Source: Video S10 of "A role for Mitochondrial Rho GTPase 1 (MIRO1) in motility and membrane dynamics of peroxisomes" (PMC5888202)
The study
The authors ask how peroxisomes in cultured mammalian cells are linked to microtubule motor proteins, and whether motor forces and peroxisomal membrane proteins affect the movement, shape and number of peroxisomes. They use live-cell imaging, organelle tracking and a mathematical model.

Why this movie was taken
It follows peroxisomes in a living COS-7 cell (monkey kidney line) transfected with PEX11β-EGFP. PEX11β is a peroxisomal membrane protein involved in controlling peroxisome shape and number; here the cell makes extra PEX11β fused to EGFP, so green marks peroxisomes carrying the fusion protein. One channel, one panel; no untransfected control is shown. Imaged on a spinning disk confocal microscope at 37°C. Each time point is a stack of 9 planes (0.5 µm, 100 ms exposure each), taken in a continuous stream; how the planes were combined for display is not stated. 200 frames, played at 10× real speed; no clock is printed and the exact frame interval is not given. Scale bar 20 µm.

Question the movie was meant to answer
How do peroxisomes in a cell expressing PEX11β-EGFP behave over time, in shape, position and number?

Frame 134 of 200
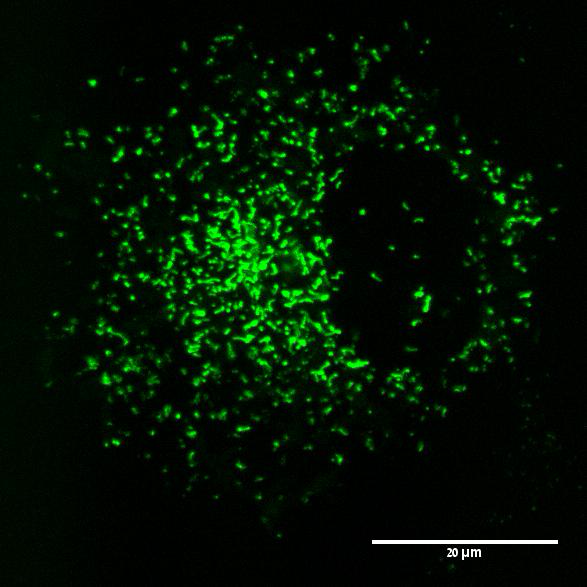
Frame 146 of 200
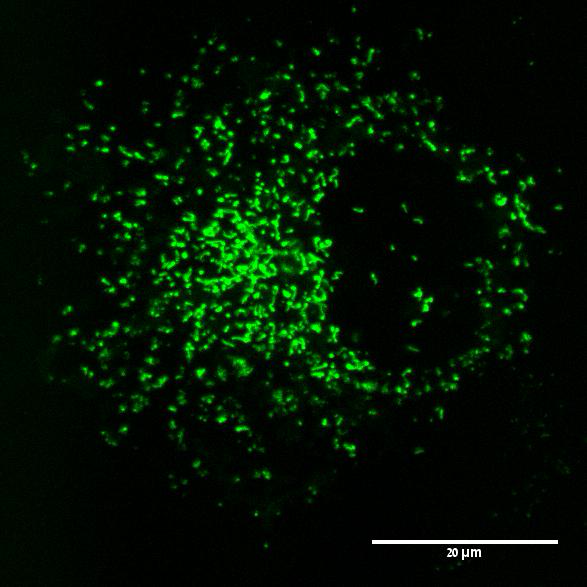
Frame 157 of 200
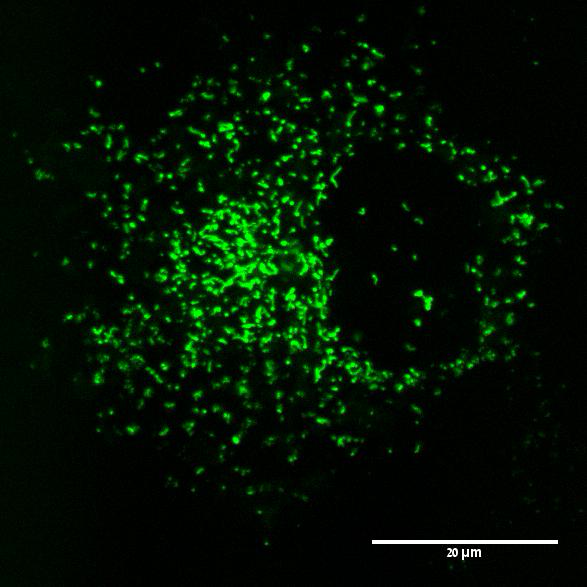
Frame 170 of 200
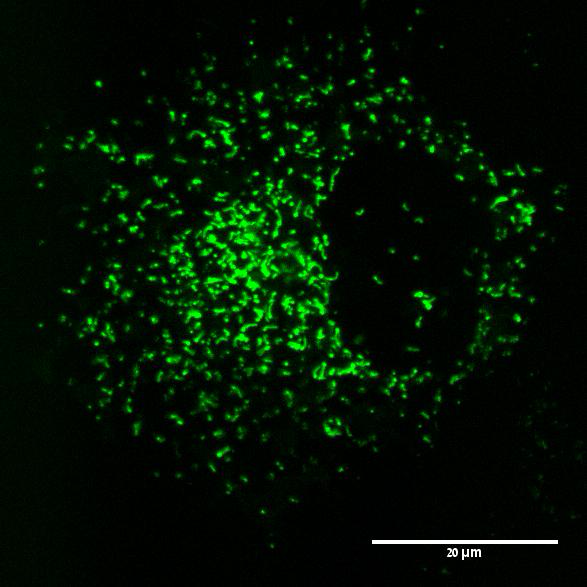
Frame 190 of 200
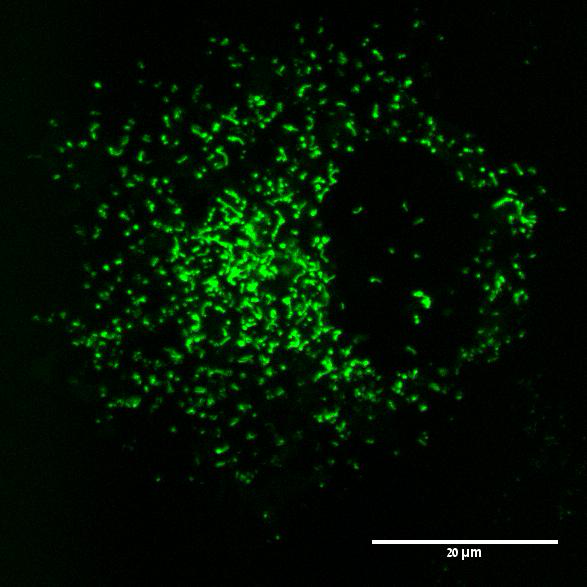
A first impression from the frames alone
An isolated peroxisome appears to divide asymmetrically, long after its directed run. Seen, from the notes' tracking: the body runs outward (frames 31-36), cycles between compact and tailed forms with steady signal, puts out a dim tail near frame 137 and separates by about 141-145. It then keeps roughly 60% of its signal to the end. Established: PEX11β promotes tubule growth from a globular body before DRP1-dependent scission. Inference: the cut occurs about 100 s after fast transport, while the organelle is nearly stationary, so sustained long-range pulling was not needed at the moment of separation. The retained daughter stays put and the smaller one travels, which suggests that tether and motor attachments were divided unequally.

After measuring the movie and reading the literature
Parked peroxisome splits after run, already published
One peroxisome that had run outward and then stood nearly still for about 100 frames came apart into a larger piece that stayed put and a smaller piece that wandered off; the source paper already shows this same event as a division in its Figure 5C.

The deciding tests for fission (photoactivation across the neck, DRP1 or MFF imaging, raw z planes) could not be run on this file. What follows is one event in one cell.

In this COS-7 cell making PEX11β-EGFP, one peroxisome leaves the crowd near the upper left edge as a bright head with a thin tail leading, parks by about frame 37, and stays isolated for about 100 frames. It alternates between tailed and compact shapes with nearly constant signal. A lobe appears at frame 137, a gap at 141, brief re-contact at 143, and the pieces are clearly apart from 145.

The separation is real. Body signal steps from 10,498 +/- 386 to 6,801 +/- 273 and stays there, while the fragment carries 3,714 +/- 467; the sum is 1.01 of the signal before. An unexplained rise of about 8% at frames 136-139 is too small to be an arriving fragment.

A signal step does not prove fission. In control Video S1, two peroxisomes that begin apart dock for about 40 frames, one circles the other, and they part with a ratio of 0.62. What distinguishes the present case is history: a tail continuous with the head until about frame 75, and no arrival afterwards. The head held 0.50-0.66 of the signal in 12 sampled tailed frames, near the 0.58-0.67 kept later, although the longest tails gave only 0.50-0.55. The kept piece shows no tail in 60 of 60 later frames. I infer that the tail was lost near its neck; when it was cut is unknown, and the daughters may have stayed stuck together.

The body was not in transport at separation (net 0.09 µm in 16 frames). That does not show that force was unnecessary, since local pulling is not excluded. Unequal sharing of tethers and motors is not shown: the fragment's path is 10.5 µm for a net 1.84 µm (straightness 0.17), which does not look like directed transport.

The core finding is not new. Figure 5C follows this same organelle through run, static phase and division at 135-141 s, citing this video. The text says the parked body may be docked or ER-tethered and the protrusion's motion does not seem microtubule-directed. Figure 4B draws the tethered mother and motor-bearing daughter, and the model separates the elongation from a mother body. A review calls peroxisome division asymmetric. Left as new is bookkeeping for 1 event: conserved signal and a 65:35 split. No repeat was found in 2 other movies, neither of which uses PEX11β-EGFP.

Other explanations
1. Two docked bodies came apart (about 7%). For: the S1 look-alike, two bodies separate at 1-31, docked about 33-76, one circling the other, parting with ratio 0.62; the fragment here also shifts around the body at 137-144 and re-contacts at 143. So a signal step alone is not diagnostic. Against: a smooth continuous tail moved as one unit and lasted until about 75, and no arrival is seen. The object's origin in the crowd before frame 26 could not be traced.
2. Scission earlier, for example at compaction near frame 76, daughters staying stuck until 137-145 (about 20 points of the 85%, a timing variant). For: compact at 76-136, re-contact at 143. Against: nothing direct.
3. A body from another plane or a passing particle (about 3%). A dim speck passes on the right at 134-141 and the segmented signal is about 8% high at 136-139. Against: the speck is much fainter than the fragment and remains separate; an arrival does not explain the body's own loss.
4. Bleaching, focus or saturation (under 2%): the loss is a local step matched by the fragment.
5. Pulling by motors at the moment of separation: not testable; the body does not move and the fragment's later path is not directed.

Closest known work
PMC5888202 (opened, source, nearest): same organelle, movie and reading. What is left as new is only the intensity and mobility bookkeeping of this one event.
PMC8853631 (opened in passages, review): describes peroxisome growth and division as asymmetric, mother body and daughter tubule (citing Delille 2010, Huybrechts 2009); same principle, no single-event quantification in the passages read.
PMC9377713 (opened in passages): PEX11β expression divides elongated peroxisomes through FIS1 and DRP1; the passages read concern population morphology.
PMC4467191 (opened in passages): PEX11β overexpression fragments peroxisomes, needing DLP1 and MFF; no single-event kinetics in the passages read.
PMC7001505 (opened in passages): Miro modulates peroxisome fission but is not required for long-range transport in MEFs.
PMC7262603 (opened in passages): long peroxisome tubules without MFF, supported by PEX14 and microtubules.
PMC6284566 (opened in passages): commentary on Miro1, nothing on this event.
PMC10998583 (opened in passages): mitochondrial 'tail-autotomy' fission, a thin tubule cut at or near the body; same geometry, different organelle, force-driven.

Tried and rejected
Automated search for step changes in tracked objects: 6 hits in S10 (this one strongest; 4 of the other 5 inspected, none a clean tailed split) and 172 in S1 (8 inspected, mainly neighbours touching or parting). The detector does not separate division from contact, so no division rate is given. Fragment tracking after about 157 rejected because it merges with neighbours. Run-speed tracking in a check locked onto other objects, so no run speed is reported and its 'run 31-36' line is discarded. A thin tether at 137-144: the valley exceeds the two-blob model at 138-140 but is at or below it at 137 and 142-144, so it is unproven.

